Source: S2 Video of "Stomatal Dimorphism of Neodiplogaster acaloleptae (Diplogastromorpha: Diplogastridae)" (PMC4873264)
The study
The author cultures this beetle-associated nematode, describes its two adult mouth forms, stenostomatous (narrow mouth) and eurystomatous (wide mouth), tests which culture conditions induce the wide form, and films live worms of both forms with food.

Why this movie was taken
It belongs to the feeding observations of the stenostomatous form, here with the body of a dead nematode as food. For this form, live adult females from the laboratory culture (NKZ339) were mounted on an agar pad with a few fungal hyphae and viewed by light microscopy. Single panel, no fluorescent marker; colours and shading are optical. The paper divides the feeding apparatus into stoma (mouth cavity), anterior pharynx (procorpus and metacorpus), posterior pharynx (isthmus and basal bulb) and cardia, which leads to the intestine. No clock or scale bar is visible in the frames supplied; frame interval and scale are not stated.

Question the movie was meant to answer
What do the stoma and the parts of the pharynx do while the worm is at this food, and how do their movements relate in time?

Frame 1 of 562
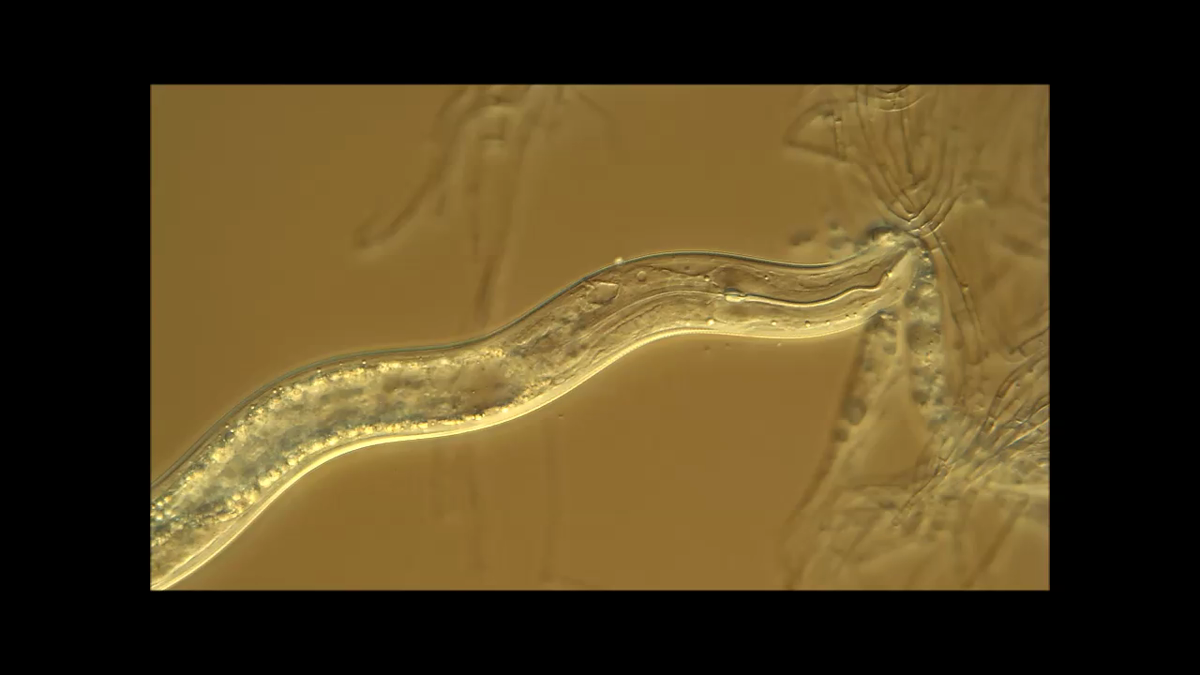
The system is the feeding tube of an adult *Neodiplogaster* female of the narrow-mouthed form, with her head against granular material that is probably the dead nematode's body, beside fungal hyphae. Food enters through the stoma, which in diplogastrids is armed with a movable dorsal tooth, and passes through the anterior pharynx (procorpus and metacorpus), the isthmus, the basal bulb and the cardia into the intestine. In related nematodes, radial muscles pull open the cuticle-lined pharyngeal lumen to create suction, and the lumen closes by elastic recoil when they relax. The diplogastrid basal bulb is mainly glandular and lacks a grinder, so the metacorpus is expected to be the main pump. The movie asks whether stoma, anterior and posterior pharynx move together or in sequence.

Here the procorpus lumen appears largely closed, its refractile lining forming one thin, continuous line back from the head. It ends in a short, thicker refractile piece in the metacorpus, where the lumen lining is probably heavier or slightly open. The isthmus and basal bulb are harder to delimit, ahead of an intestine whose cells are packed with refractile granules, probably stored reserves. The mouth is buried in the food, so the tooth cannot be judged, and one frame cannot show whether she is pumping or swallowing.

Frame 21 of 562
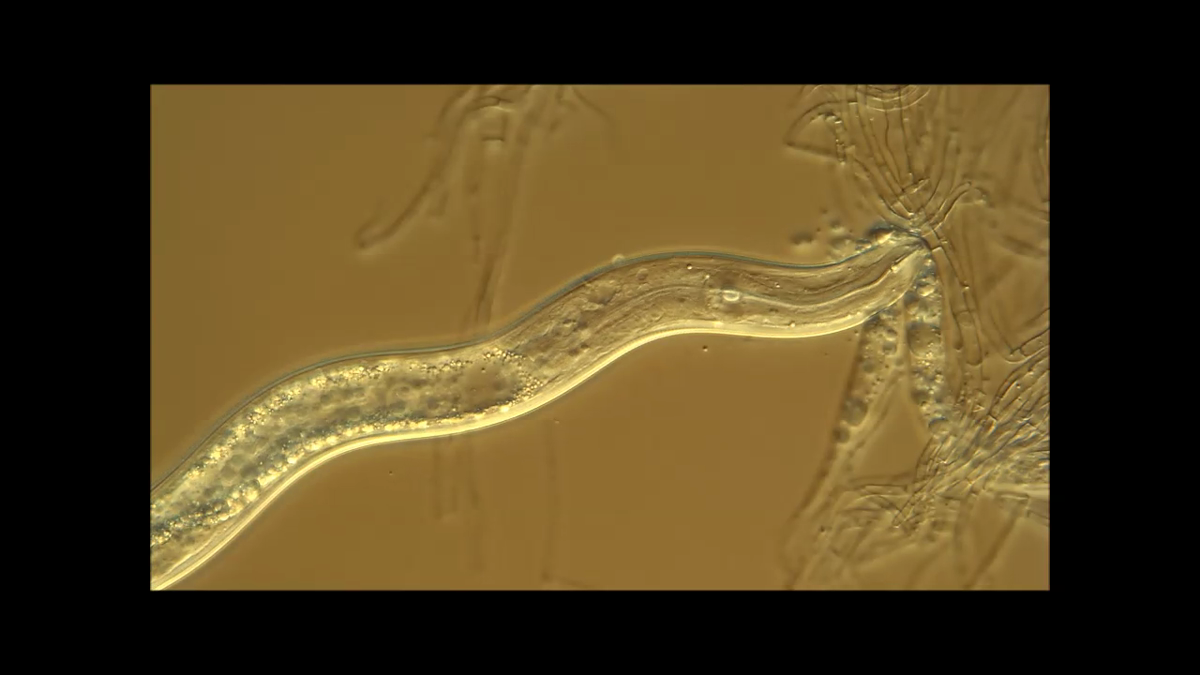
The metacorpus is pumping. Twice in this interval its lumen lining opens from a flat, bright piece into a tall, divided oval for three or four frames and then shuts (frames 5–8 and 12–15), and a third opening is beginning at the end. The hyphae and food look the same through the first two openings, so a focus shift does not explain them. Radial muscles are probably pulling the cuticle-lined lumen apart, which would draw fluid back from the stoma, and elastic recoil then closes it.

The front of the tube moves in step. While the metacorpus is closed, the procorpus lining is bent just behind the stoma. At each opening it straightens, and the small refractile piece at its front, probably the stoma base, shifts toward the lips. The procorpus lining itself stays a single line.

The female keeps her head on the food and her body almost motionless, so this activity belongs to the stoma and pharynx. The finer look of the intestinal granules late on comes from focus, not transport. No bolus can be followed, and the tooth and basal bulb are still unreadable.

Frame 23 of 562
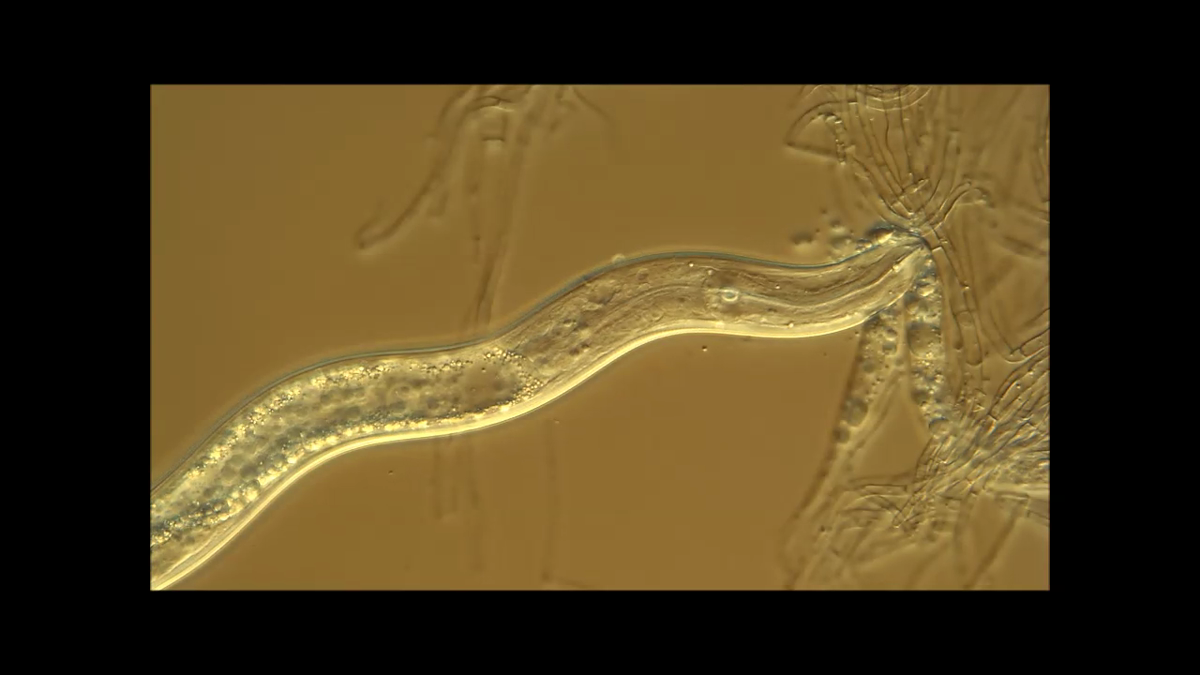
The metacorpus is in the open phase of its third stroke: over two frames its refractile lining goes from a flattened oval to a taller, rounder ring with a darker centre. The focus is moving a little, as the hyphae and food sharpen, but the change has the form and timing of the two earlier openings, about eight frames after the last. Radial muscle fibres are therefore probably shortening and pulling the thick cuticle apart, lowering the pressure inside and drawing fluid or fine particles back from the stoma.

The procorpus lining loses contrast with the focus change, but it runs straight into the stoma base and the earlier bend has gone. It does not visibly part, so only the metacorpus is seen to open. The isthmus and basal bulb cannot be read at this level. No food can be seen moving, and the tooth is unresolved.

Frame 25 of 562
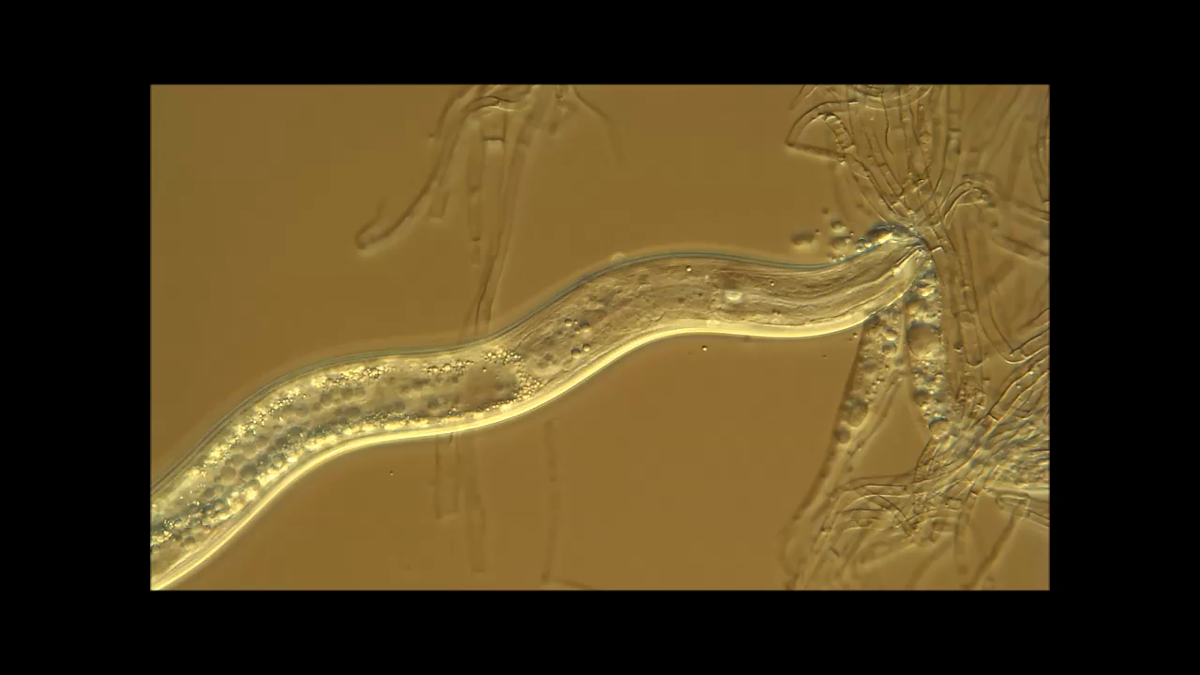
The metacorpus closes its lumen, completing the third stroke. Its open ring flattens by the middle frame and is a bright, filled cup in the last. The radial muscles are probably relaxing, so that the cuticle recoils and pushes the contents toward the isthmus. Focus jumps in that last step, sharpening the hyphae and the intestinal granules and fading the procorpus lining, so the exact shape of the cup owes something to a new optical level. The closure fits the rhythm already seen, in which each opening lasts only a few frames.

The new level brings out the stoma as straight refractile walls behind the lips. The droplets in the food beside the head keep their places, so no bulk flow into the mouth is visible, although fluid intake could go unseen. The rounded bodies now distinct around the posterior pharynx were probably already there, out of focus, and are not evidence of a swallowed bolus.

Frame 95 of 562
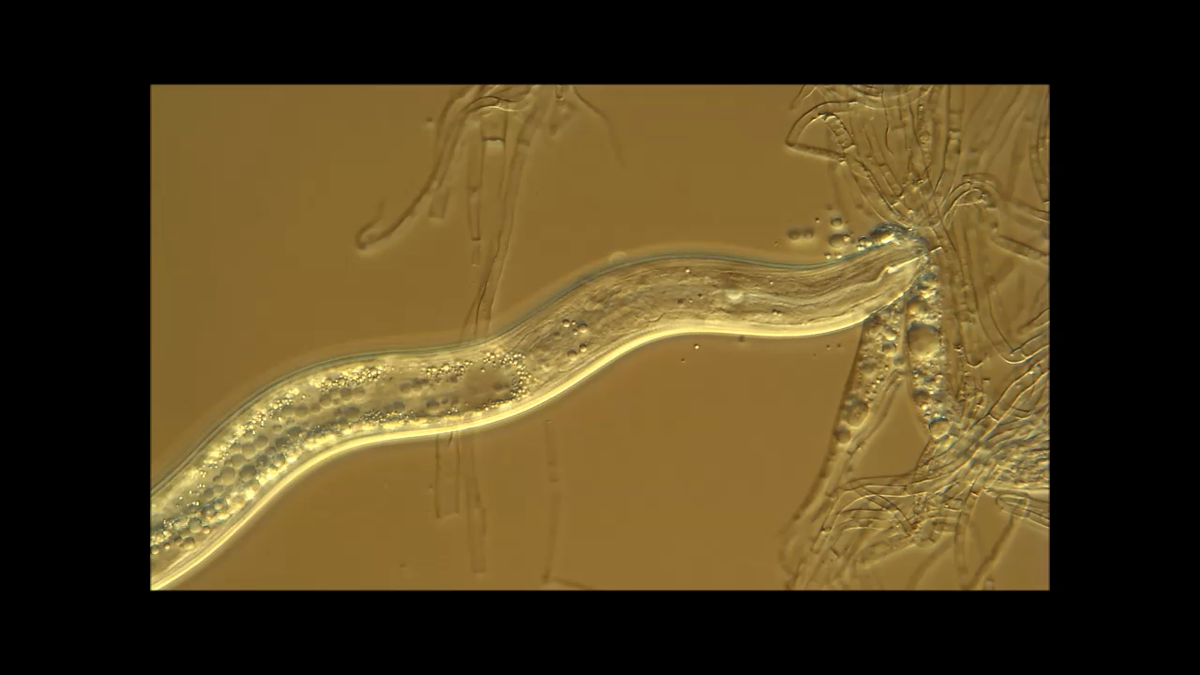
The whole feeding tube works rhythmically. The metacorpus makes six strokes, at about frames 32, 43, 54, 63, 72 and 82, each a bright cup that becomes a paler ring for about three frames, and then rests closed until the end. The hyphae do not change with the strokes, so focus is not the cause.

The stoma can now be made out: straight refractile walls run back from the lips to a bright thickened base. This base slides toward the lips as the metacorpus opens, starting within about a frame of it, and slides back about a frame after the metacorpus closes, bending the flexible procorpus behind it. In a close relative the teeth are joined to the cuticular cylinder at this level (PMC10119125), so the stroke probably also moves the teeth, which are not resolved here.

The posterior pharynx takes part. The rounded bodies are carried slightly forward with the basal bulb at each stroke and return together, so they belong to the tissue and are not food. After the first four strokes the bulb stays shifted two or three frames longer than the metacorpus stays open, while a smooth pale space appears at its rear near the cardia, probably lumen opening to pass fluid on. After the last two strokes it returns with the metacorpus. No bolus is resolved.

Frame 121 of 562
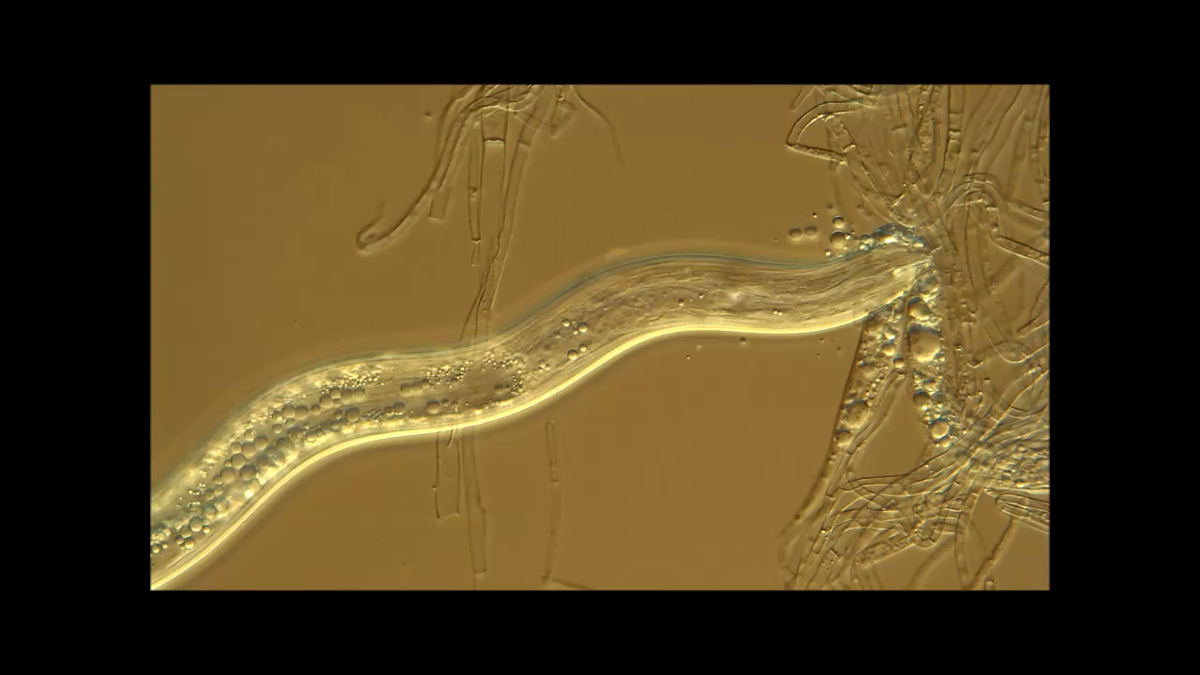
The metacorpus takes up pumping again after its pause, with strokes at about frames 98, 107 and 116, roughly nine frames apart. Its lining goes from a bright cup to a wider, paler ring and back each time, and is closed at the end. Focus drifts one way and makes the lining fade late on, but it does not reverse with the strokes. Radial muscles probably hold the lumen open in the ring phase, and elastic closure pushes the contents on.

The stoma keeps time. Its refractile base moves toward the lips with the first two openings, beginning within about a frame of the metacorpus, and slides back one or two frames after closure. The later shrinking of the base to a short wedge fits the focus change instead.

The basal bulb also moves, most strongly two or three frames after the metacorpus has closed in the first two strokes, with the smooth pale space enlarging at its rear. Fluid may then be passing from the metacorpus through the posterior pharynx in sequence, although no bolus is seen. Droplets in the food hardly move, so any intake is fluid or very fine material. The tooth is unresolved.

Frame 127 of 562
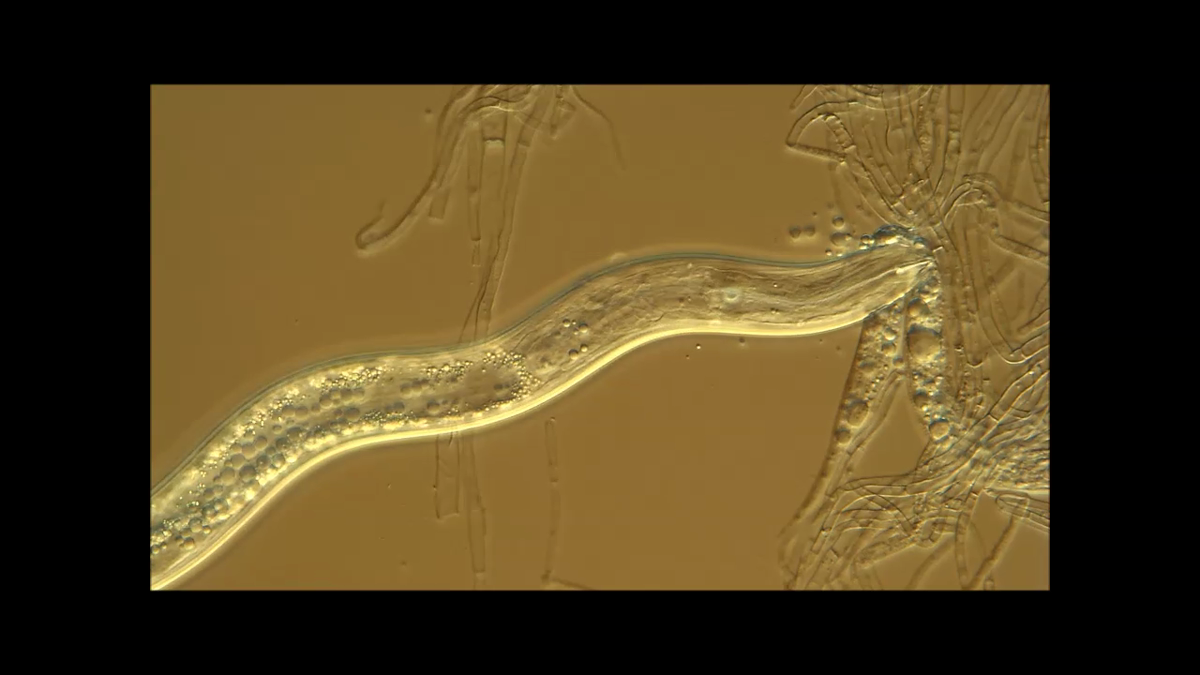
The metacorpus opens for its next stroke late in this interval, about ten frames after the last. Its lining stays a bright cup at first, then widens and ends as a small, distinct ring with a darker centre. The focus moves during the same steps, softening the large intestinal droplets, so the shape alone would be weak evidence, but the change comes when the established rhythm predicts it. Radial muscles are probably holding the lumen open.

The new optical level brings out the stoma as straight, refractile walls behind the lips. A stroke of its base cannot be separated from the focus change here, and the tooth is not resolved. It also shows fine granules curving around a clearer zone at the front of the intestine, probably near the cardia. The rounded bodies around the posterior pharynx keep their arrangement, and no bolus reaches the gut.

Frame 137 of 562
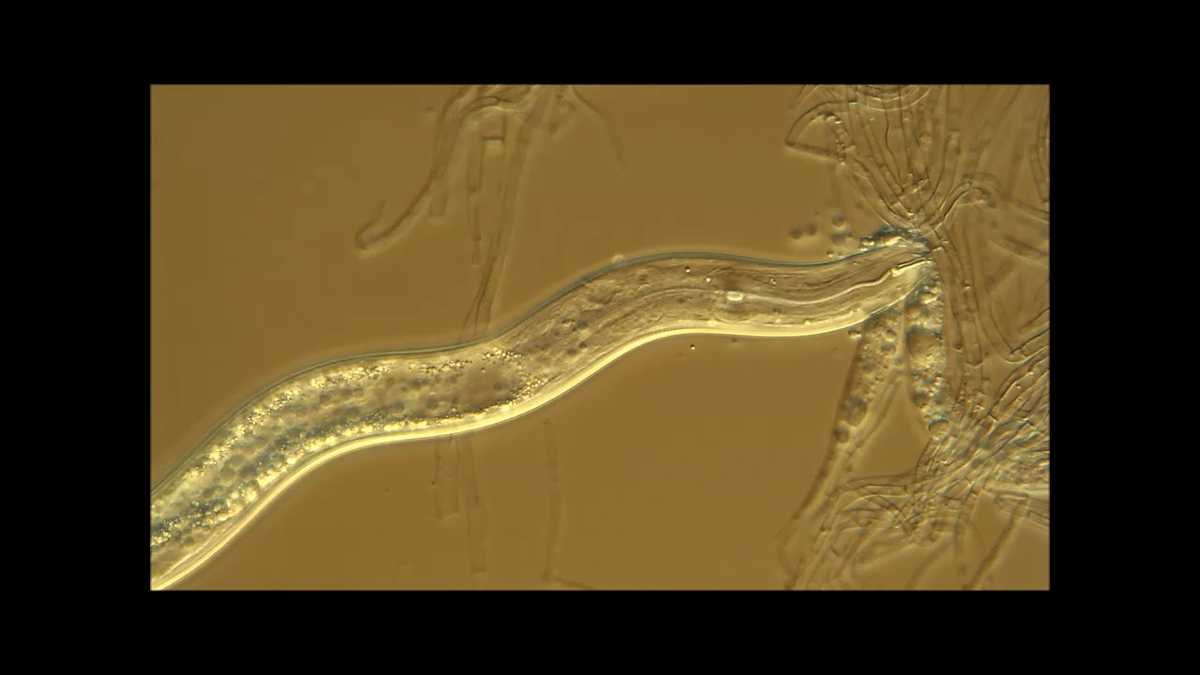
The female's feeding tube, now seen close to its midline, is in the closed phase between strokes. The metacorpal ring that ended the last interval shuts in one step, as focus reaches this plane, and the lining then stays a bright cup for about ten frames. The radial muscles are probably relaxed.

The rest of the tube takes its resting form. The stoma is a narrow tube with straight, parallel cuticular walls, fitting the stenostomatous form. Its thicker base has slid back from the lips, and the procorpus lining just behind it folds into a wave, as it would if a flexible tube were given slack. At the very end the base begins to move forward again while the metacorpus is still closed, so stoma advance can start slightly before the metacorpus opens. The procorpus lumen is a single narrow, unbroken line throughout.

No tooth stroke or bolus is visible. A droplet becomes distinct between the head and the food, but it could have slipped out or simply come into focus, so it does not show intake.

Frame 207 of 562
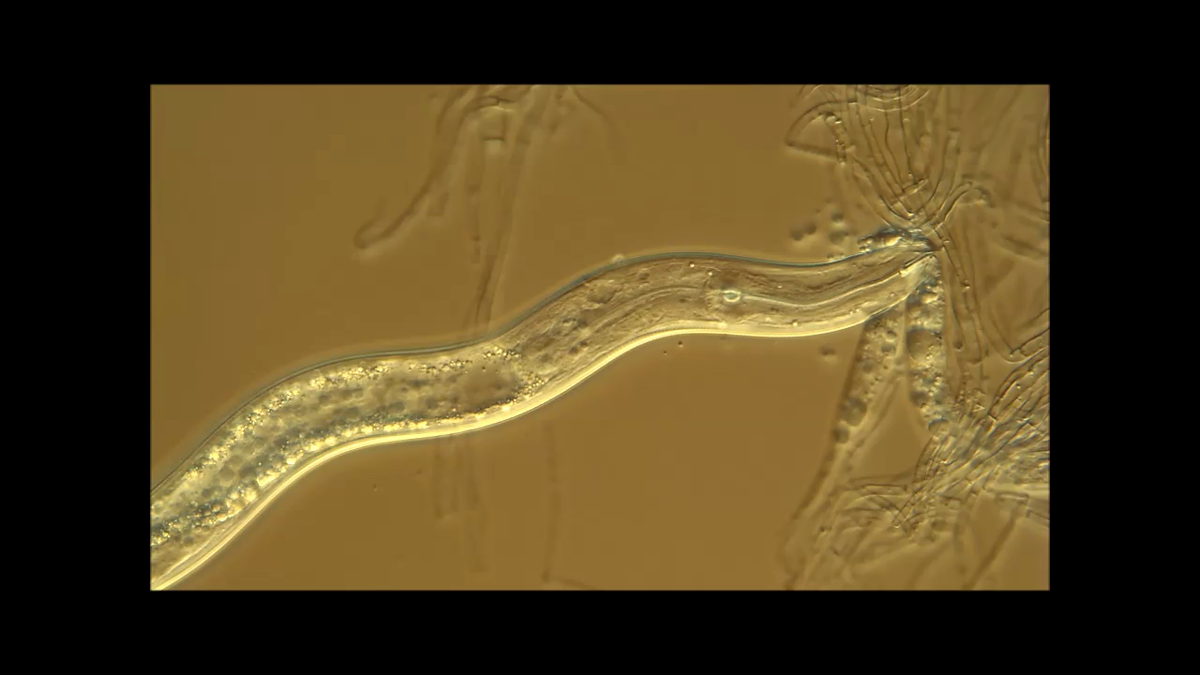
The metacorpus pumps steadily, with nine strokes at intervals of about five to ten frames. One is much deeper than the rest: around frames 159–160 the lining parts into two curved plates across a dark gap, roughly doubling in height, then is a low cup again one frame later. The procorpus opens in this stroke too: its lining splits into two lines near the stoma at frame 158 and further back by 159, so the anterior pharynx probably opens from front to back when the suction is strong. In ordinary strokes the procorpus stays a single line.

The stoma moves with the pump. In the first strokes its base advances by about a tenth of the body width, starting with the metacorpus or up to two frames before it, and the wavy procorpus is drawn straight. At the same time the metacorpal lining shifts backward, so the tube is stretched from both ends, probably because radial muscle lengthens as it narrows. The base returns over several frames after closure. Later in the interval its travel is smaller.

The basal bulb shifts with the strokes, and after some of them it stays shifted for a frame or more after the metacorpus has closed. In C. elegans, too, corpus and terminal bulb contract almost together and the corpus relaxes before the isthmus (PMC4791602).

The droplet beside the head drifts away from the food, so it is not being drawn in. No bolus is resolved.

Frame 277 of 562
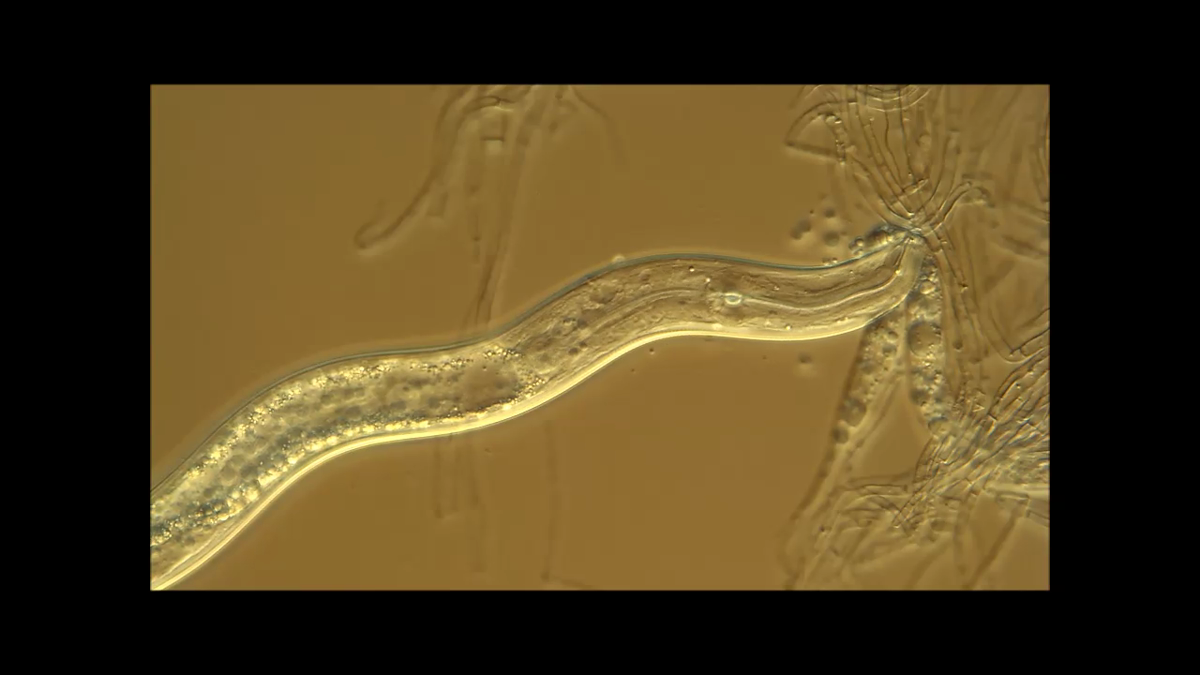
The female pumps through most of this interval and then begins to swing her head. Her metacorpus opens at about frames 220, 235, 239, 246 and 258, and again in the last two frames. The opening at 234–235 is deep, parting the metacorpal lining into two plates and splitting the procorpus lining into two lines.

The kinks behind the stoma follow this rhythm. While the metacorpus is closed the stoma base slides back and the procorpus buckles. The base moves forward and the line straightens one frame, sometimes two, before the metacorpus opens, most clearly before the strokes at 220 and 235. Stoma advance therefore starts the stroke, or starts with it.

The basal bulb stays shifted for two or three frames after the three middle strokes, and a smooth pale patch spreads at its junction with the intestine, probably fluid or lumen opening there. After the strokes at 220 and 258 it returns at once, so posterior movement does not outlast every stroke.

From about frame 262 the head bends sharply and the stoma swings from nearly in line with the body to steeply across it, while the trunk stays still. Body-wall muscle on the concave side probably does this, re-aiming the lips or levering at the food. No stroke occurs until the bend is complete, a gap of about 19 frames, so pumping slows as the head starts to work.

